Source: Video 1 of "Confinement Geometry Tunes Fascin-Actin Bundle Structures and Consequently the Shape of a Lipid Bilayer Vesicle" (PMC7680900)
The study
There are no cells here. The authors use a cell-free system, enclosing purified actin and actin-crosslinking proteins inside giant unilamellar vesicles (GUVs; about 70% DOPC, 30% cholesterol), to study how crosslinked actin and a lipid membrane interact in a cell-sized space. Fascin is a short crosslinker that joins actin filaments into bundles.

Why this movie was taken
It follows GUVs containing actin (5 µM, 10% ATTO 488-labelled) and fascin at a fascin/actin molar ratio of 0.5, with no other crosslinker, under repeated 488 nm light at a long exposure (3 s). Green is actin; red is a trace fluorescent lipid marking membrane. It is a single merged panel showing several GUVs, from a spinning disk confocal microscope with a 60× objective. Samples were imaged at least 1 h after actin polymerization and bundling. One frame per 3.6 s; the printed clock runs from 0.0 to 514.8 s. Scale bar 10 µm.

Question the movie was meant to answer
What happens, if anything, to the enclosed actin and to the vesicle membrane during prolonged 488 nm exposure?

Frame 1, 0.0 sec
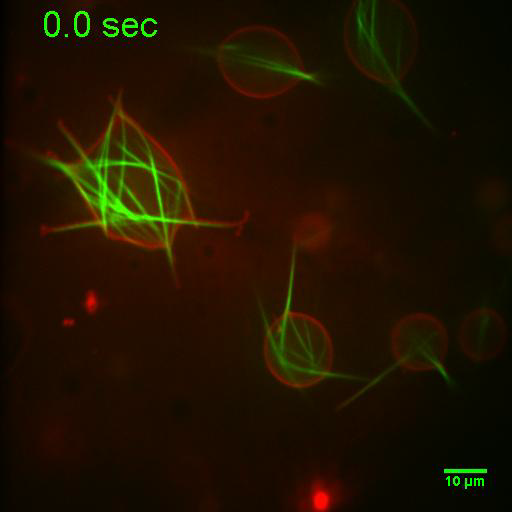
Each vesicle is a cell-sized mechanical contest between stiff actin bundles and a soft lipid shell. Fascin packs actin filaments tightly side by side, in other work with parallel polarity as in filopodia, and the resulting bundles resist bending over many micrometres. A bundle longer than its compartment must either bend or push out the membrane, which resists through tension and bending stiffness. There are no motors, and assembly had at least an hour to proceed, so little active remodelling is expected. The experiment asks whether this balance survives 488 nm light, which excites the ATTO 488 on actin. In other work, exciting fluorophores on actin, ATTO 488 among them, generated reactive oxygen species that severed filaments (PMC11957145).

At the start, the bundles are winning. In the largest vesicle, straight bundles cross the lumen and stretch the membrane into an angular shape about 30 µm long, with spikes reaching about 10 µm outward. Lipid signal follows several spikes to their tips, so they are membrane-sheathed; at one end, curled lipid continues past the actin, probably as slack membrane tubule. The vesicle in the upper corner is also deformed, drawn to a taper where its bundles converge into one long spike. The other small vesicles stay nearly round yet also carry actin spikes, so the load there is concentrated at a few points. Their spikes show little lipid signal, but probably lie in thin membrane tubes too.

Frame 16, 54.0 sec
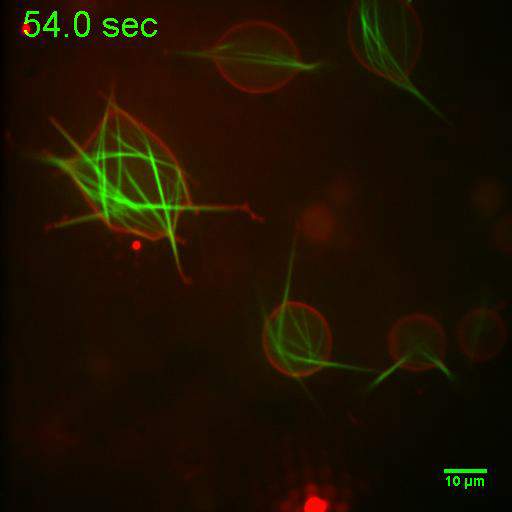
The balance between bundles and membrane holds through the first minute of illumination. In the largest vesicle, the same bundles cross at the same places and the membrane remains angular, with its long dimension steady at about 30 µm, so fascin crosslinks are still carrying the load, with no sign yet of filament severing or membrane rupture.

The slack lipid is what moves. Beyond the actin tip, the forked curl unfurls, straightens by about 36 s, then bends again, reaching several micrometres past the bundle. This flexing fits an actin-poor membrane tubule fluctuating thermally, in contrast to the stiff actin-filled shaft. Short lipid stubs also become visible along the lower edge, and the lower spike now ends in a lipid hook. These could be early release of excess membrane, but a small focus shift could also reveal them.

The smaller vesicles keep their shapes, including the taper on the corner vesicle. On the V-bundled vesicle, one spike swings and looks shorter within 7 s, probably because it tilted or rotated rather than depolymerized. A faint lipid tip on the upper vesicle's spike supports membrane sheathing there too.

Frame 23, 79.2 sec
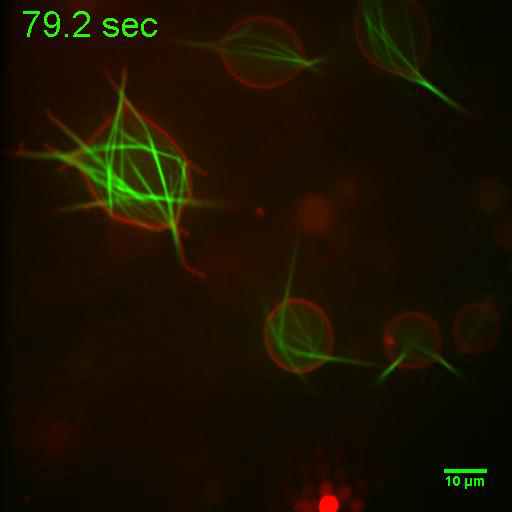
The large vesicle is still framed by its fascin bundles, but the membrane has probably begun to relax around them. The same struts cross the lumen and no bundle visibly breaks or retracts. After about 65 s, however, the straight flanks start to bow outward, and the long dimension of the section, steady near 30 µm until then, shortens to about 28 µm by 79 s. The load is therefore easing while the struts still look whole, as expected if bundles or their junctions soften before they come apart, although a slow tilt could also change the outline.

Tilt is at work on the spikes. The long spike opposite the main bundle convergence loses its outer actin signal while its lipid tip persists as an isolated spot, and meanwhile spikes on the opposite side and at the apex become sharper. Opposite changes on one vesicle fit rotation through the focal plane better than local disassembly. At the apex, the spike may also look longer because the membrane is pulling back from it.

Membrane tubules are now more prominent. At the lower spike, the lipid hook has become a bent tubule several micrometres past the actin, and the stub beside a bundle corner lengthens. Excess membrane may be flowing into these actin-poor extensions, but tilting could also reveal them.

In the upper small vesicle, the bundle appears as several bowed strands converging at the spike base, probably because a different side is now in view.

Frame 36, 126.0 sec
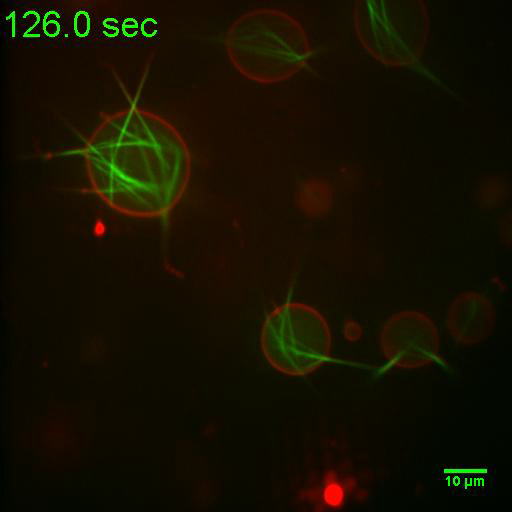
The balance now tips clearly toward the membrane. The rounding that began near 70 s is fastest from about 90 to 119 s: the large vesicle's long dimension falls from about 28 to 24 µm and it becomes nearly circular in section, probably because membrane tension overcomes a weakening actin scaffold. Many struts still cross the lumen, so rounding begins before the network is gone, but they grow dimmer and blurrier while the diffuse actin signal between them rises by about a fifth over the first minute. Bleaching alone would dim the bundles without adding haze, so filaments or fragments are probably leaving them, through severing or failed fascin crosslinks. Photodamage is plausible, but a concurrent tilt or focus change could contribute.

Spikes survive the rounding, but now leave the smooth membrane at narrow bases, and the two at the apex splay into a clear X. The lower spike loses most of its actin signal while its lipid hook remains, so its membrane tube outlasts visible actin there.

Other vesicles follow. The corner vesicle keeps its tapered end until about 105 s, then loses it and is round by 126 s with its spike still in place. The central vesicle's haze rises by a similar fraction, and several vesicles show fainter bundles. Relaxation in a second, separate vesicle argues against tilt alone and favours a field-wide effect.

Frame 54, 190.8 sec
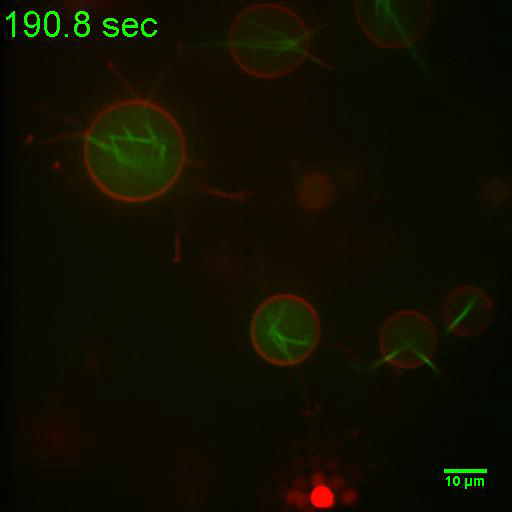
The actin scaffold is now coming apart, in the spikes and the lumen together. From about 137 s, actin signal withdraws from the outer parts of most of the large vesicle's spikes while their lipid remains; the thickest one keeps an actin core until about 176 s. The emptied tubes start to hook and curve, so they have lost stiffness as well as fluorescence, which bleaching alone cannot explain. Thin spike bundles probably fail early because they contain fewer filaments.

Internal struts fade steadily over the same period. At about 165 to 169 s they lose contact with the lower membrane, then shorten and fragment, leaving a zigzag remnant in diffuse actin. The haze stays inside a smooth, round membrane, so the vesicle has not ruptured. Bare tubules persist instead of retracting, probably because tension is low and they store the excess membrane.

The central smaller vesicle repeats this: its long spike becomes a faint lipid tube, and a star-shaped remnant sits inside. Its haze between the bundles is now more than 40% above its first-minute level despite continued exposure, the clearest sign that actin is moving from bundles into the lumen. Disassembly is uneven, however. The neighbouring V-shaped bundles survive, and the far vesicle's rod sharpens, probably by rotating into focus. Fascin or filament photodamage remains plausible, but these images cannot distinguish them.

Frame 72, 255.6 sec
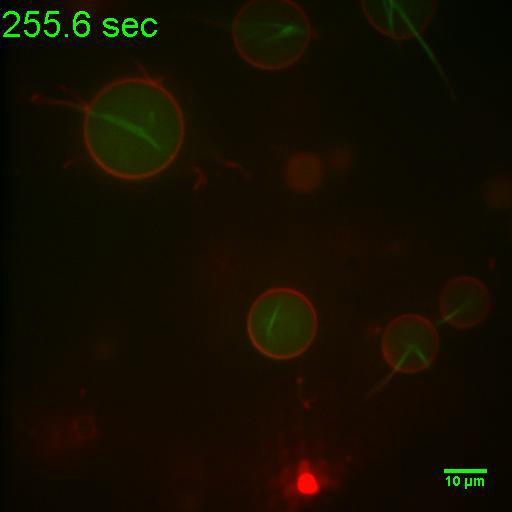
The large vesicle's scaffold falls from a network to essentially one bundle, so the membrane no longer has a frame bearing on it. Its zigzag struts drop out mostly between about 200 and 225 s, leaving a slightly bent bundle about 18 µm long that runs from the base of one spike and ends short of the opposite membrane, plus a short, faint fragment. The lumen is now filled with nearly even haze, which fits filaments or fragments dispersing; the haze itself slowly dims, so bleaching is also at work. Some neighbouring strands may also have merged into the survivor.

The membrane stays intact, round and steady at about 22.5 µm across. Its emptied tubules curl and change shape within seconds, as flexible lipid tubes without actin cores would.

The central vesicle's star shrinks to one short rod by about 234 s. On the upper vesicle, the short spike becomes a mostly lipid tube, while the longer opposite spike still holds actin at about 230 s and then fades from view, which may only mean that it left the focal plane. Among the V-shaped bundles, one arm no longer projects outside, while the other still does. The corner vesicle keeps a long, bright spike, perhaps because its bundle is thicker or receives less light, but from about 245 s it is gently curved, so it may be losing stiffness.

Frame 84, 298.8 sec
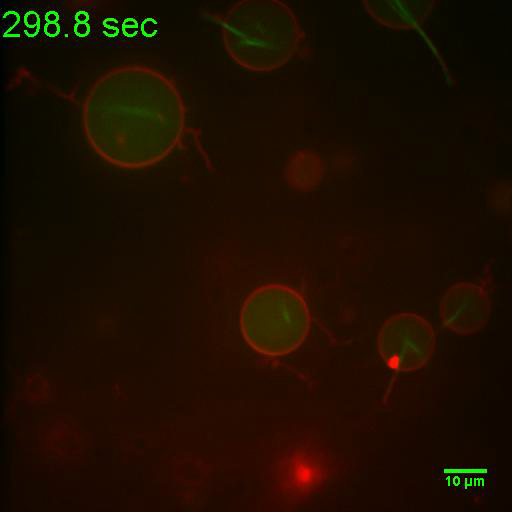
The large vesicle's last strut lets go of the spike base it ran from and turns in the lumen, so it probably carries little load. It blurs at about 280 to 288 s but is sharp again by 295 s and still about 15 µm long, so that dimming was mostly a passage out of focus. Its peak signal is nevertheless roughly half what it was near 260 s, while the haze falls much less, so it may also be thinning. The central vesicle's rod turns too, looking longest near 270 s and about half that length by 299 s, which tilt alone could produce.

The membranes stay round, closed and unchanged in diameter. Tubules that looked detached now join the large and central vesicles, supporting retained membrane rather than shed fragments. Lipid-rich spots also appear within the large vesicle's outline, perhaps tubules or folded membrane that lie inside it or cross over it. The V-shaped bundles dim, and their remaining spike becomes mostly lipid signal yet stays fairly straight, so some actin may remain. The bright lipid clump there probably drifted into focus.

Disassembly is still uneven. In the upper vesicle, an actin-filled spike crosses the membrane and comes in and out of focus, and beside its short lipid tube a bright lipid bulge appears at the surface. The corner vesicle's curved spike also keeps its actin.

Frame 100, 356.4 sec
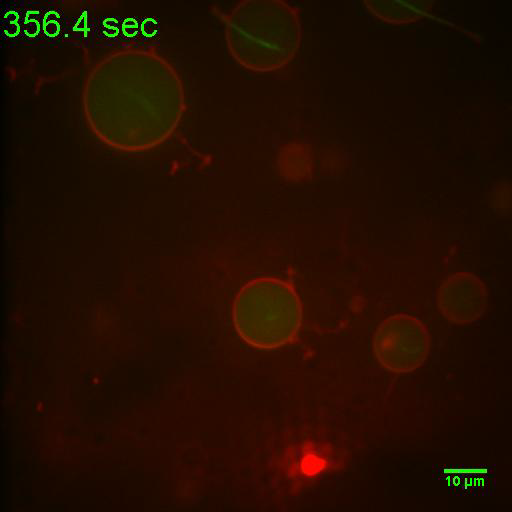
The small vesicles now follow the large one: bundles that had outlasted their neighbours fade, so their resistance was a delay, not immunity. The V-shaped pair keeps both arms until about 317 s. Then only a faint, partly curved remnant stays in the focal plane and its spike becomes a dim lipid tube, though a tilted bundle could be hidden above or below. The adjacent vesicle's rod, which had crossed the membrane as a short spike, also fades from view by about 350 s. In the corner vesicle, the spike swings and its outer half becomes mostly lipid, repeating the loss from the tip inward.

The large vesicle's last bundle is more durable than it looks in any one frame. It blurs, returns sharp at about 331 to 335 s at nearly 15 µm long, and blurs again, as one long, free bundle turning through the focal plane would. The central vesicle's rod fades similarly and reappears only as a short bright piece, either shortened or seen nearly end-on. Haze persists and keeps dimming slowly, so bleaching continues alongside dispersal. The upper vesicle's bundle blurs, then returns sharp and straight, probably through rotation rather than regrowth.

Membranes stay round and closed, with the large vesicle still about 22.5 µm across. Its tubules, and the central vesicle's, keep bending and now show knots, perhaps coiled or beaded slack membrane.

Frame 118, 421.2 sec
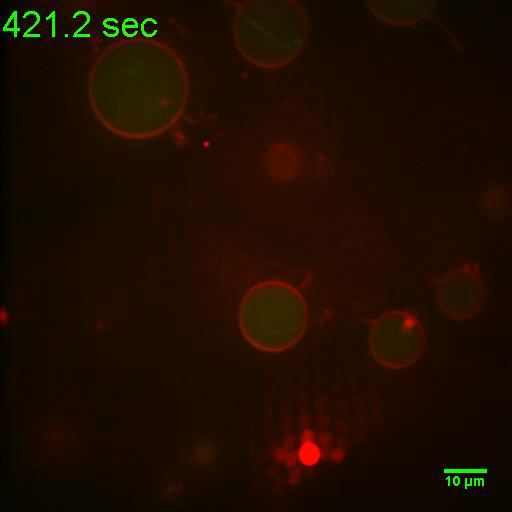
Disassembly now reaches nearly every vesicle, leaving mostly closed lipid spheres filled with dispersed actin. The large vesicle's bundle turns sharply into focus once more at about 360 to 364 s, still about 15 µm long, then appears shorter, about 9 µm by 378 to 382 s, and is only a doubtful trace by 421 s. The central vesicle's rod is visible near 389 to 396 s, then shows only as a faint streak beside the membrane at about 414 to 418 s, and is out of view at 421 s. Uniform bleaching would dim bundles and haze together, so losing the bundles against persistent haze still favours dispersal, although rotation out of focus may hide remnants.

The V-bundled vesicle shows how much rotation can hide: a faint straight bundle in line with its spike comes into view at about 385 to 403 s before vanishing, and its lipid spike starts to bend. The upper vesicle also weakens, to a thin line that nonetheless crosses most of its lumen when it lies in the focal plane, near 400 s and again at 421 s. A small, bright actin clump drifts past its edge from about 410 s, either inside or just outside. The corner vesicle's spike becomes a curved, mainly lipid tube.

Membranes stay round and the large vesicle's diameter is unchanged. Its visible tubules now lie closer to the surface, perhaps coiled or partly out of focus.

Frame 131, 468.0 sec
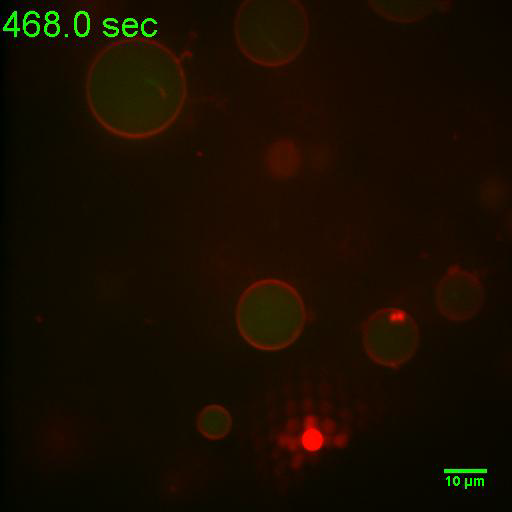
The system is now in a slow end phase: the remaining actin turns and fades inside closed vesicles, with no sign of bundles rebuilding. The upper vesicle's line is still long and distinct at about 432 s, then dims as its angle changes, and by 468 s it is a short, faint streak, so loss and rotation out of focus both probably contribute. The small actin clump near its edge passes through the focal plane again at about 439 and 454 s. In the central vesicle, a faint streak beside the membrane shows until about 432 s and is then no longer seen against the haze.

The large vesicle also keeps a remnant. A very faint streak from about 439 s becomes a thin, curved one about 5 µm long by 454 s, clearer at 468 s. Lipid signal at one end suggests a bent bundle remnant attached to a membrane tubule, perhaps one turned inward or lying across the vesicle. It bears no visible load, because the membrane stays circular with unchanged diameter.

Tubules keep changing shape and focus; the central vesicle's dwindle to a small bump, which could mean reabsorption or movement out of plane. A small vesicle drifting into focus holds diffuse actin without visible bundles, consistent with field-wide dispersal, although its starting state is unknown.

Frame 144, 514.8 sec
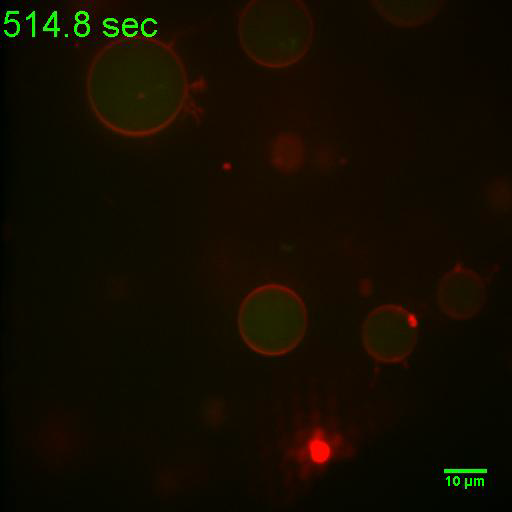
The system ends with membranes relaxed and closed around mostly dispersed actin, while a few bundle remnants persist. The upper vesicle's bundle is still there as a thin line, seen on and off between about 475 and 508 s, so much of its earlier dimming was rotation. A compact actin clump flashes beside it at about 482 s, and a patchy cluster is in view at 514.8 s instead of the line. Because similar clumps have passed through this vesicle's plane before, this is more likely a separate aggregate or a tilted view than the line fragmenting. In the large vesicle, the curved streak gives way to a small lipid spot and a faint actin trace, which fits a turning remnant still associated with membrane. The central vesicle shows only even haze.

Excess membrane remains stored in flexible tubules. Branched, crumpled ones spread several micrometres from the large vesicle, and the formerly V-bundled vesicle shows tubules on opposite sides. Tubules missing from one frame need not have been reabsorbed. The large vesicle is still round and about 22.5 µm across.

Overall, the actin scaffold fails while the membranes stay closed. Light-induced damage to fascin or filaments is plausible, but without an unilluminated control in this movie, neither the cause nor the target is established.

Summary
Fascin-bundled actin acts as an internal scaffold that pushes against a soft, closed lipid membrane. At 0 s, bundles hold the largest vesicle in an angular shape about 30 µm long, draw the corner vesicle to a taper, and extend membrane-sheathed spikes; the other small vesicles stay nearly round but carry spikes. This balance holds for about 65 s. The largest vesicle then rounds up, slowly at first and fastest from about 90 to 119 s, while many struts remain, so the scaffold loses its mechanical grip before it disappears. The corner vesicle loses its taper by 126 s. From about 137 s actin leaves most spikes, their lipid tubes become flexible, and internal struts fade alongside, leaving essentially one bundle by 225–255 s. Haze between bundles rises as they weaken, by about a fifth in the largest vesicle by 130 s and by nearly half in the central one by about 205 s, then slowly dims with bleaching. The largest vesicle's last bundle turns freely and is still about 15 µm long at 364 s; bundles in other vesicles also fail late, some after 317 s, and a few remnants persist at 514.8 s. The visible membranes stay closed, and the largest remains about 22.5 µm across after rounding.

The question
Under prolonged 488 nm exposure, the bundles come apart into diffuse actin, and the membrane they deformed relaxes to a sphere without visible rupture, keeping excess lipid in flexible tubules. The movie shows this sequence clearly: compare 0.0 and 126.0 s for rounding, 255.6 s for bundle loss, and 421.2–514.8 s for the end state. Bleaching alone cannot explain the rounding, the limp tubes or the rise in haze, although focus and rotation blur individual timings. The cause is answered only partly, because this movie has no unilluminated control. Companion movies help: with α-actinin and no fascin, bundles under a similar 3 s exposure dim by about two thirds in 240 s but keep their contrast and still span the vesicle, whereas fascin-only and mixed bundles dissolve into haze. The outcome therefore depends on the crosslinker, which makes fascin a plausible weak point. Filament damage is not excluded, since excited fluorophores can sever labelled actin in other work (PMC11957145).

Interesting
First, the largest vesicle rounds before its struts vanish. Bundles may soften, or lose their junctions, before dispersing; a drop in membrane tension would not readily explain it. Moderate confidence: tilt is concurrent, but the corner vesicle relaxes too. Fast 3D imaging with low-dose far-red actin, plus bundle fluctuation analysis, could test this.

Second, lipid tubes outlast their actin and curl instead of retracting. Membrane tension may be too low to pull them in, or membrane asymmetry may stabilize their curvature. Confident about persistence, unsure why. Micropipette aspiration or an osmotic upshift and downshift could show whether tension or excess area controls them.

Third, failure is staggered: many spikes empty while internal bundles remain, and vesicles differ by minutes. Thinner bundles, less fascin or uneven illumination could explain this. Moderate confidence in the stagger, low in the cause. Measuring labelled fascin, bundle thickness and local light dose per vesicle, with and without an oxygen scavenger, would distinguish them.

